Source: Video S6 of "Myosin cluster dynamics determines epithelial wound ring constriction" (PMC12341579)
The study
The authors grow MDCK (dog kidney epithelial) monolayers around micro-fabricated PDMS pillars. Removing the pillars leaves round wounds of controlled size, each bordered by an actomyosin cable. They follow myosin clusters, bright spots about 1 µm in size along this cable, and classify them as radial (constant angular position) or tangential (moving along the perimeter).

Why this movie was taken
Here the pillars were left inside the monolayer as a physical barrier, to see whether cluster dynamics can be controlled externally. No drug is mentioned for this movie. Left panel: phase contrast, with the pillars as large discs. Right panel: fluorescence of MRLC-GFP (myosin regulatory light chain, reports myosin) in the same field; the pillars are the black discs. The printed clock (hh:mm:ss) runs from 00:00:00 to 14:55:00 over 180 frames, so about 5 min per frame. Scale bar 50 µm. The methods give a pillar diameter of 50 µm, but the discs look larger than the bar, so their exact size is unsure.

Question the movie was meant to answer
With the pillars in place, what happens to the ring outline and to the myosin clusters along it over time, and do the clusters move, and in which direction?

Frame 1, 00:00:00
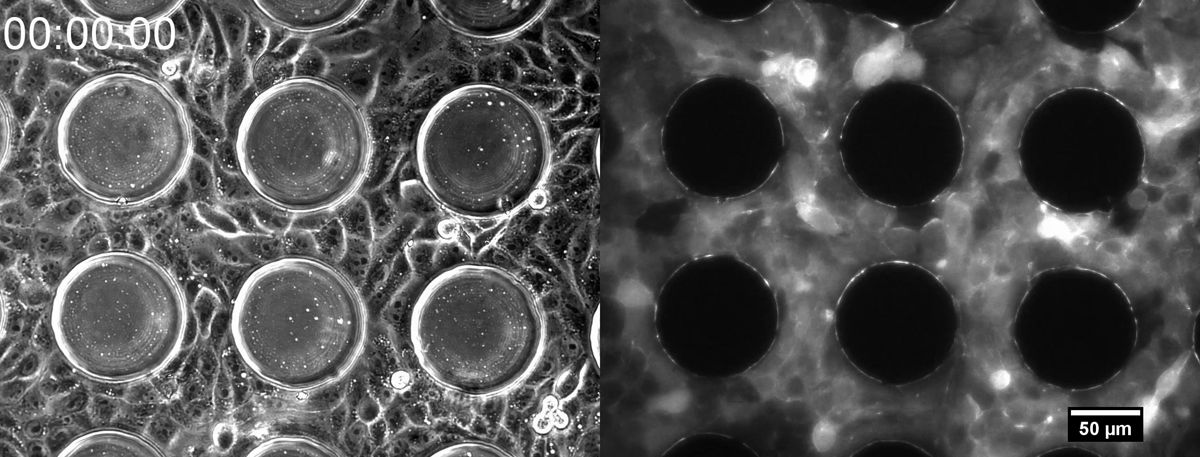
The MDCK cells form a near-continuous sheet around the PDMS pillars, and where they meet a pillar they have assembled myosin into a thin ring that follows its contour. Each ring is a chain of short arcs contributed by neighbouring cells, presumably coupled through their junctions. In epithelial wounds, phosphorylation of the regulatory light chain lets myosin II form filaments that pull on actin, and the resulting cable tension can draw a free edge inward like a purse string. Here the pillar blocks that inward movement, so the experiment asks whether clusters form, persist and travel when the ring cannot close.

At the start, MRLC-GFP marks the rings as uneven, beaded lines, with bright spots and streaks separated by dimmer stretches, so myosin is already concentrated locally along the edge without any wound having been opened. The outlines are nearly circular, as expected if the cells press or pull against a stiff obstacle. One ring is interrupted beside a dark patch, which could be a weakly expressing cell or a small gap in the sheet. Cell bodies differ greatly in brightness, probably through reporter expression and cell thickness, so brightness between cells is a poor measure of contractility. Whether clusters are radial or tangential cannot be judged from one frame.

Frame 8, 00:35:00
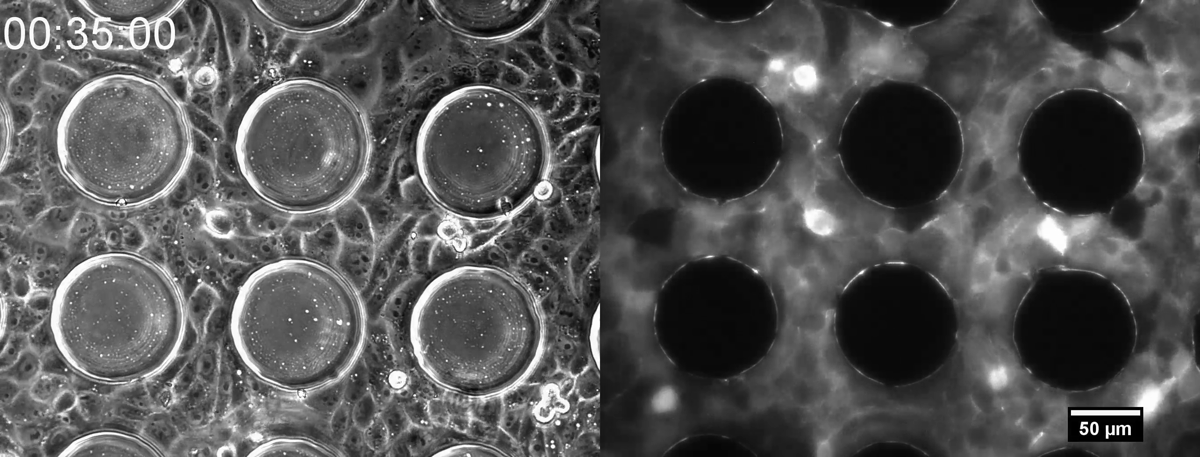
The cells keep their myosin rings pressed around the pillars for these 35 minutes, and no ring closes or shrinks, as expected with a solid obstacle in place. MRLC-GFP still marks beaded arcs along most rims. Most spots hold their angle, but one bright cluster on the lower-left ring slides counterclockwise along the cable, by about 7 µm in the first half hour. So a cluster can travel around a ring that cannot close.

One ring does deform. By about 00:10, the lower ring nearest the scale bar has an outward corner where its myosin line is weak. The corner reaches about 6 µm by 00:30 while the adjacent arc flattens. A cell there has probably lost contact with the pillar or with its neighbour, letting tension straighten the cable between the remaining attachments; a dim cell shifting into that spot could look similar.

Away from the rims, an elongated cell between pillars rounds up and its MRLC-GFP signal brightens. This could be mitotic rounding or the start of extrusion, and greater thickness alone could explain the brightness.

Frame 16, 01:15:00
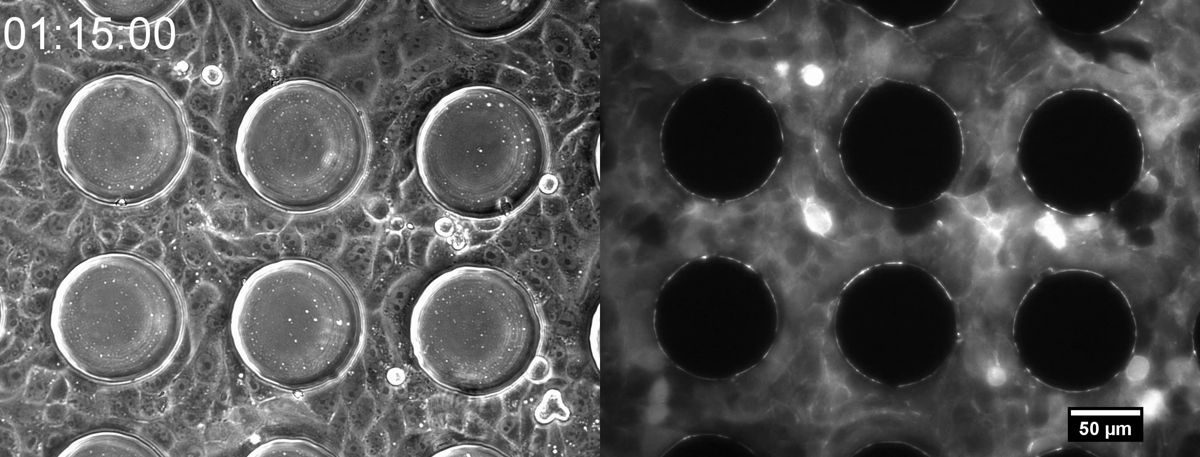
The cells repair the one deformed myosin ring. At the lower ring nearest the scale bar, the outward corner shrinks from about 00:40 and the outline is nearly circular again by about 00:55, leaving a small myosin spur. The detachment suggested earlier was therefore transient at most: the edge cells probably spread back against the pillar and reconnected their arcs. The other rims stay round and beaded. The sliding cluster on the lower-left ring slows and nearly stops by about 01:15, after roughly 14 µm of counterclockwise travel, while most beads elsewhere keep their angles.

Between the pillars, an elongated cell gains a bright MRLC-GFP outline by 00:50, and by 01:10 the signal has gathered into a star-shaped junctional focus. Rounded, phase-bright bodies appear there by 01:15. This fits extrusion, in which neighbours are known to contract actomyosin around a leaving cell, though local crowding or division is possible. Another cell rounds up against the repaired ring without visibly breaking its myosin line, so neighbouring shape changes need not disrupt the cable.

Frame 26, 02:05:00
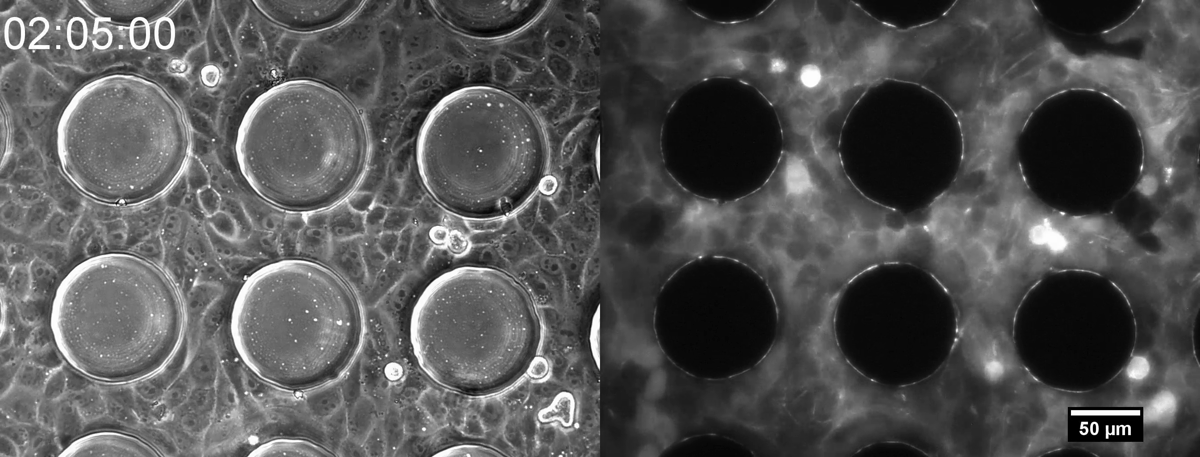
The edge cells remodel at two sites while most of the pillar rings hold their shape. Under the upper-middle pillar, a dim patch touching the ring narrows from about 01:40. By 02:05 only small dark remnants are left and the myosin outline comes to a small outward point there. Neighbours have probably squeezed a weakly expressing cell or closed a small gap; the point suggests the cable is pulled outward or locally detached.

Next to it, the star-shaped myosin focus stays strong until about 01:30, then breaks down to a faint spot, and the rounded phase-bright bodies disappear from there. The contraction was therefore transient, which fits a completed extrusion, though I see no cell leave.

A bright rounded cell between the left and middle pillars becomes two-lobed by 01:25, then dims and spreads, probably a division.

On the lower-middle ring, the brightest arcs stay at roughly the same angles. On the upper-right ring, however, two neighbouring clusters draw together and merge by about 01:45. The merged cluster then starts to slide counterclockwise along the rim, as two contractile foci on one cable might do when they pull on each other.

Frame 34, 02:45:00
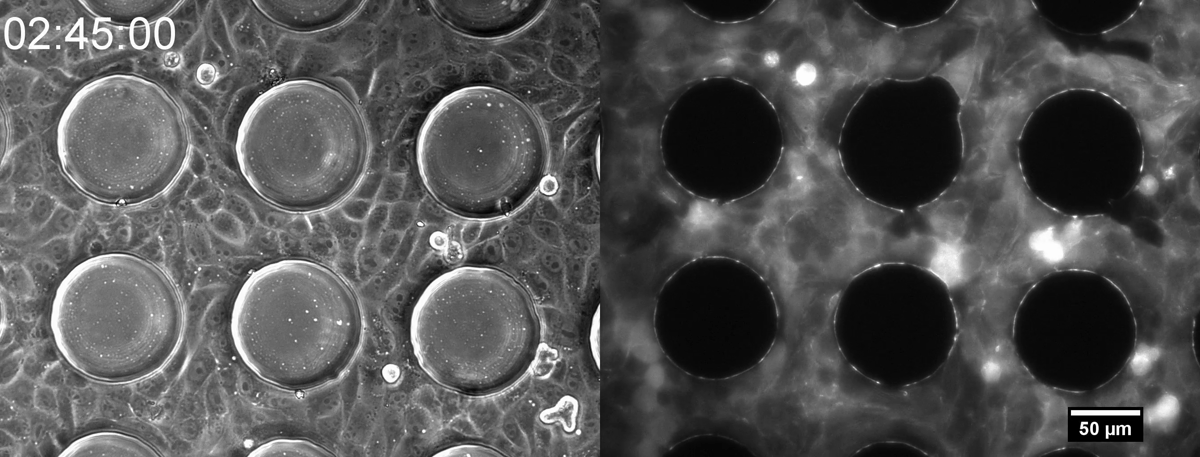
The edge cells let go of part of the upper-middle pillar. Until about 02:25 this ring's upper right follows the pillar; it then straightens slightly, and by 02:40 it has bowed outward into a rounded pocket. A triangular cell behind the pocket, bordered by bright MRLC-GFP fibres, narrows and brightens as the edge retreats, so it probably lost adhesion and contracted. Sideways pull by its neighbours could also do this. The pocket's own myosin line is faint, while the flanking arcs stay beaded near their original positions, so the rest of the ring holds.

Under the same pillar, two dim, cell-sized patches widen again by 02:20 and persist, with a break in the cable between them. This weakens my earlier idea that neighbours had squeezed that patch away; weakly expressing cells changing shape now seem likelier.

Beside the lower-middle ring, a cell group brightens and compacts without breaking the rim, perhaps another local contraction. The intact rings remain round and beaded. Most of their beads keep their angle, but the merged cluster on the upper-right ring slides on counterclockwise, by roughly 9 µm in these 40 minutes.

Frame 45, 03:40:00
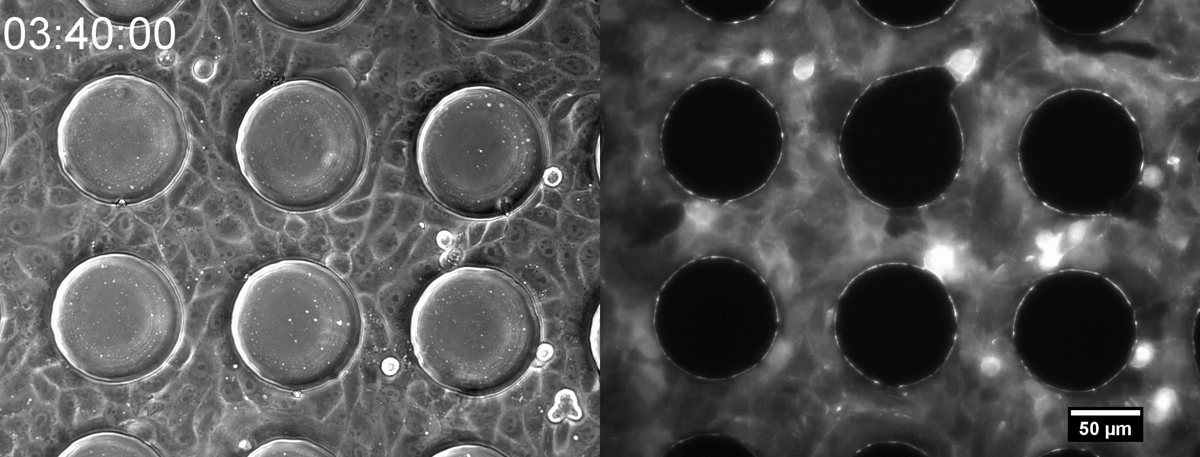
The edge cells of the upper-middle ring retreat further, turning the rounded pocket into a pointed corner. The triangular cell at its tip shortens into a compact, bright body. Most of this happens by about 03:10, and the corner then lengthens and narrows slowly. The top arc, which sagged between its ends at 02:45, is nearly straight by 03:40. A cable stretched between two anchors under tension would look like this, with the compact cell or its neighbours probably pulling the corner outward. Its compaction and brightening fit contraction, but mitotic rounding or early extrusion could also explain them, and thickness alone could raise the MRLC-GFP signal.

The dim patch under the same pillar persists, and only a faint line crosses the ring there, which still favours a weakly expressing cell over a gap. The bright group beside the lower-middle ring stays compact without denting the rim.

The other rings remain round and beaded. On the upper-right ring, the sliding cluster moves on to the edge of the weakly labelled flank by about 03:30, where it fades. It covers about 24 µm in under two hours, or about 14 µm per hour. Another, on the upper-left ring, creeps in the same rotational sense. Most other beads stay put.

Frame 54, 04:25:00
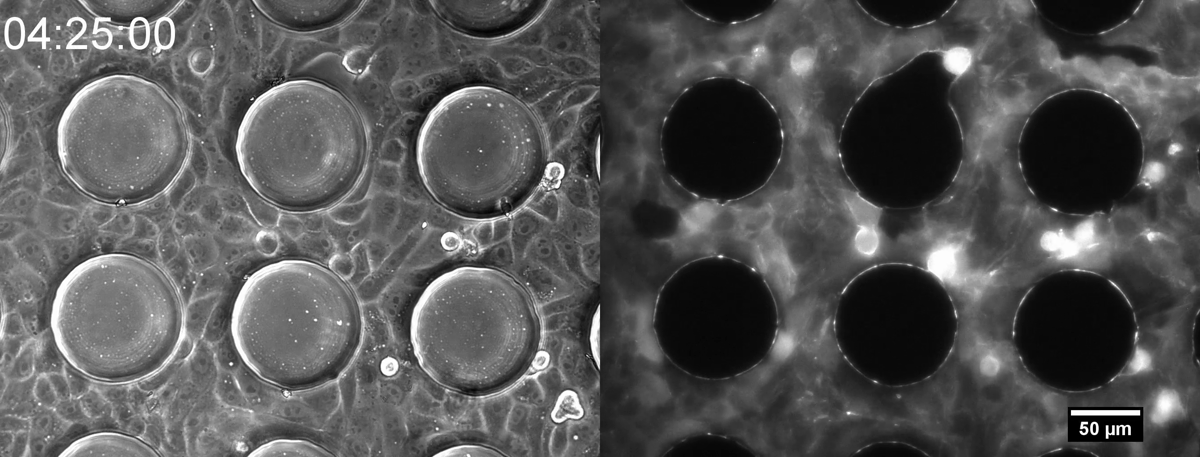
The edge cells keep pulling away from one side of the upper-middle pillar, and its ring becomes a teardrop. The corner lengthens gradually to about 24 µm and its tip broadens, while the top arc, nearly straight at 03:40, now curves inward at the neck. Tension along a free cable would tend to straighten this curve, so local pulling or pushing by attached neighbours probably shapes it. The compact cell at the tip rounds up and becomes phase-bright, which favours mitotic rounding or early extrusion over contraction alone.

Beside the lower-middle pillar, another cell rounds up and brightens around 03:50–04:00, then stays rounded with a bright MRLC-GFP cortex. It is perhaps in mitosis, but has not divided. The dim patch bordering the upper-right pillar narrows as neighbours shift, leaving small myosin spurs on that rim.

The lower-left ring shows clear tangential movement: from about 04:00, two bright clusters on its upper arc slide toward each other, each by about 6 µm in 20 minutes. A cluster near the top of the lower-right ring also moves, clockwise by about 10 µm. Mutual pulling along a shared cable could draw such foci together; cells sliding along the pillar could also carry them.

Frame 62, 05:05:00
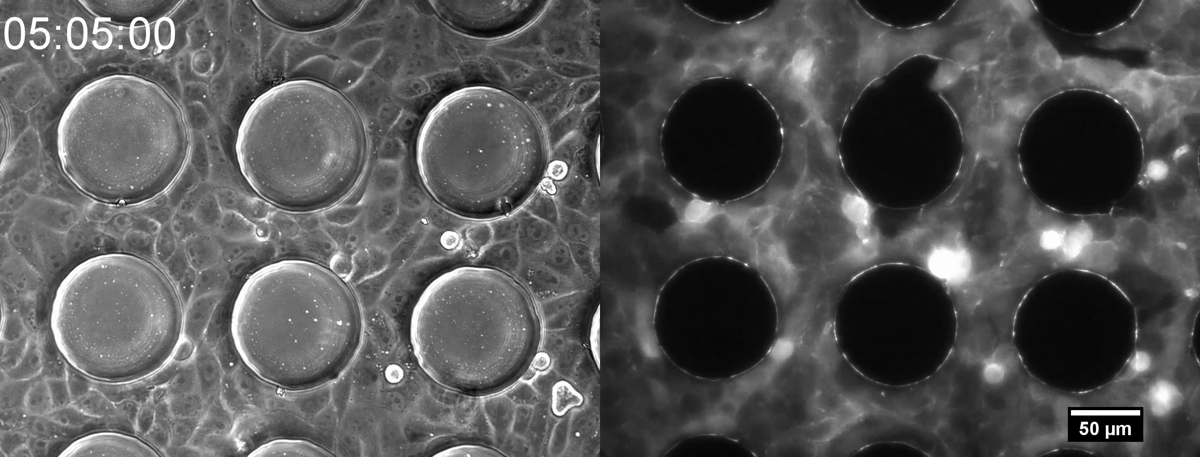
The compact cell at the tip of the upper-middle ring's corner divides. It elongates by 04:30 and separates into two bodies by 04:40. The inner one then spreads into the corner as a soft-edged, dimming body, occupying part of the vacated space by 05:05, while the outer one flattens into the sheet. The earlier rounding was therefore mitotic, not extrusion. Its earlier compaction need not have been contraction pulling on the corner. The respreading daughter is probably starting to repopulate the detached edge, but no continuous myosin line spans it yet.

Below this pillar, the rounded cell with a bright MRLC-GFP cortex elongates and by about 04:45 splits into two round bodies, with a bright focus persisting between them. This looks like cytokinesis, with myosin gathered at the furrow, though a small refractile body there leaves cell death possible. The cell above it compacts and brightens against the rim, perhaps rounding or contracting.

On the lower-left ring, the two converging clusters close to about 12 µm apart by 05:00. On the lower-right ring, a shallow outward corner appears from about 04:50 at the lower end of the upper-right arc.

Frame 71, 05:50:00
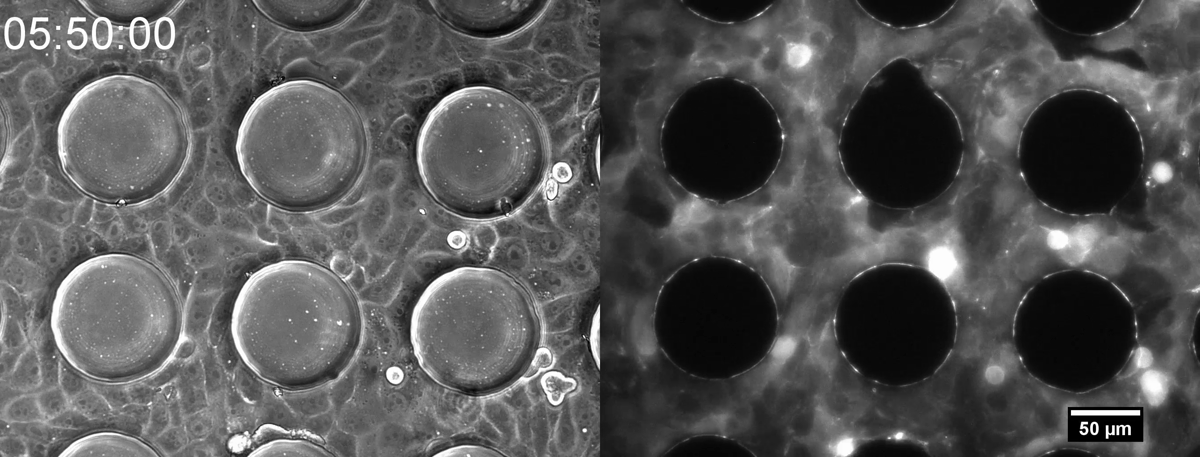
The cells begin to close the detached corner of the upper-middle ring. The inner daughter keeps a soft-edged foothold on one side until about 05:40. By 05:50 that flank is nearly straight and the hooked tip has become a shorter, broader point. This supports repopulation by the daughter, probably helped by cable tension straightening the edge. The gap is not closed, and its myosin line remains faint.

Below this pillar, the two bodies dim and spread while the myosin focus between them shrinks to a small dot. By about 05:35, phase contrast shows two flattened cells in their place. This favours a completed division, with the dot as a probable midbody remnant, over loss of a dying cell. The dim patch beside it persists.

The weakly labelled area bordering the upper-right ring widens again, drawing out its spur, so its earlier narrowing was not lasting closure. Near the bottom pillars, a phase-bright ruffled edge appears from about 05:40, perhaps blebbing or a detaching cell.

On the lower-left ring, the two converging clusters meet and fuse at about 05:20–05:40. They had approached at roughly 12 µm per hour each. Another cluster nearby slides away from that site, so tangential movement on one ring goes both ways.

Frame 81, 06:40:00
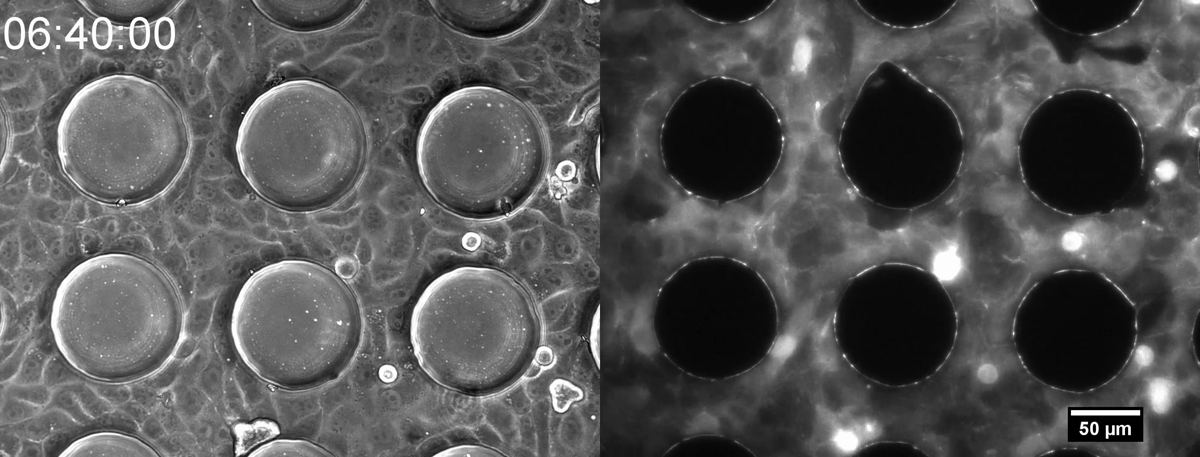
The cells put part of the lower-right ring under visible strain. A shallow corner had already marked the lower end of its upper-right arc; it eases to about 1 µm around 06:20. Over the same minutes the arc brightens modestly in MRLC-GFP. By 06:40 the corner has re-formed at about 3 µm, and the arc runs nearly straight into it beside a dim cell. A contractile segment pulling taut between two anchors would look like this. Because the corner came first, the extra myosin may be a response to load as much as a cause of lost contact; pulling by the dim cell could also contribute. A cluster near the top of this ring slides clockwise by about 10 µm, while those on its left hold their angles.

On the upper-middle ring, closure slows: the corner remains, but its right flank stays straight and carries a clearer beaded line, suggesting that the cable is reforming there. The dim area bordering the upper-right ring loses its long tail and most of the spur shrinks, so this rim keeps fluctuating.

Near the bottom pillars, the ruffled edge gathers into a compact phase-bright body, favouring a detaching cell over simple blebbing.

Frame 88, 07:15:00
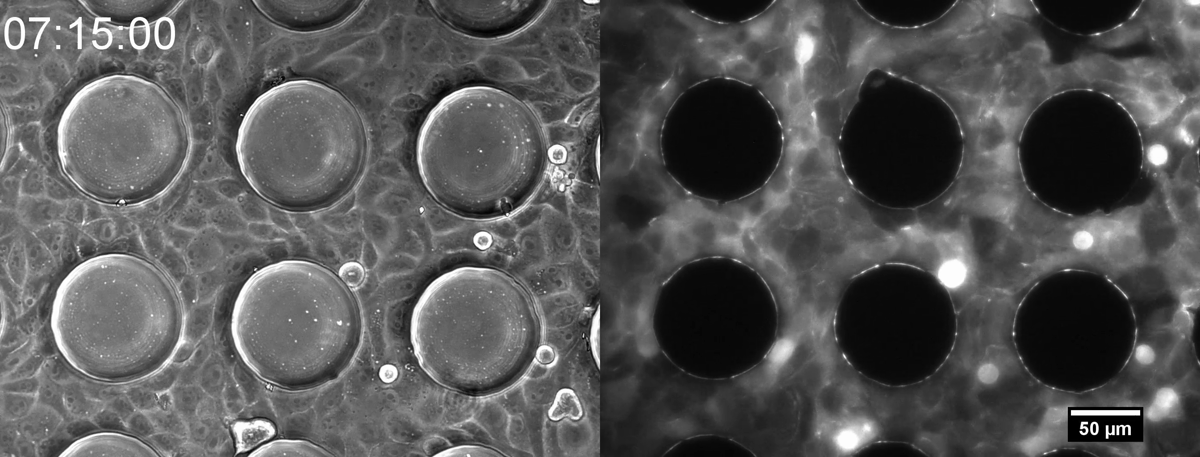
The edge cells recover the lower-right ring's strained arc. The corner is deepest, at about 4 µm, around 06:50, softens around 07:00, and the outline is nearly circular again by 07:15. The arc remains richer in MRLC-GFP than most of the ring as its shape relaxes, so myosin enrichment alone does not keep the edge off the pillar. The dim neighbour probably spread back or stopped pulling. The deep phase of lost contact was therefore brief. Clusters on the left of this ring keep their angles, while the one near the top continues to creep clockwise.

On the upper-middle ring, closure resumes modestly: the pointed corner becomes shorter and blunter, with a soft-edged body, probably a spreading cell, in its tip. The straight flank retains its beads. On the far side of this ring a bright cluster, at the border of the cell with the thin, dim cable, slides clockwise by about 7 µm, probably together with that border.

The bright cell beside the lower-middle ring rounds into a smooth sphere without denting the rim, fitting mitosis or extrusion. A myosin focus sharpens near the rightmost, partly visible ring by 07:15, perhaps a local junctional contraction. The dim area beside the upper-right ring persists.

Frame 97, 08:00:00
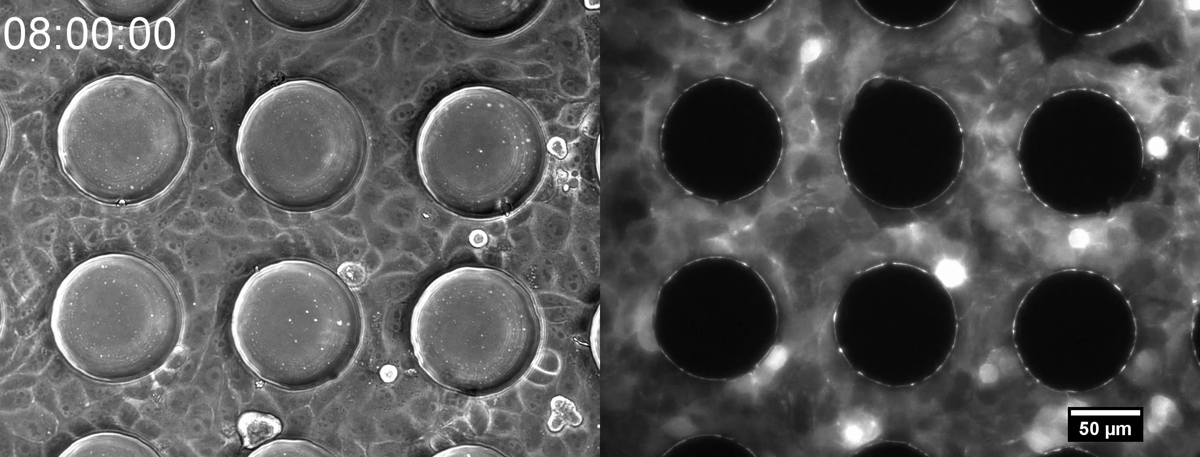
The cells nearly finish closing the detached edge of the upper-middle ring. The blunt corner shrinks gradually over these 45 minutes, and the straight flank bows back around the pillar, leaving only a small bump by 08:00. Both fit an edge that spreads back onto the obstacle while its beaded cable stays in place; the cell in the tip has probably filled most of the gap. The pillar thus seems to reset the ring to a circle after a local failure.

On the lower-right ring, the strained arc loses its near-continuous MRLC-GFP streak from about 07:30 and resolves into separate beads, as if myosin redistributed once the shape relaxed. One of these beads moves counterclockwise by about 7 µm. On the upper-right ring a lower-left bead shifts about as far clockwise, and the border cluster on the upper-middle ring continues clockwise, so tangential travel has no common direction. The dim neighbour of the upper-right ring persists.

The sphere beside the lower-middle ring turns ruffled in phase contrast from about 07:50 without dividing, which now favours extrusion or death over mitosis. Beside the lower-right ring, a rounded cell swells into a hollow-looking, dimmer body, perhaps blebbing.

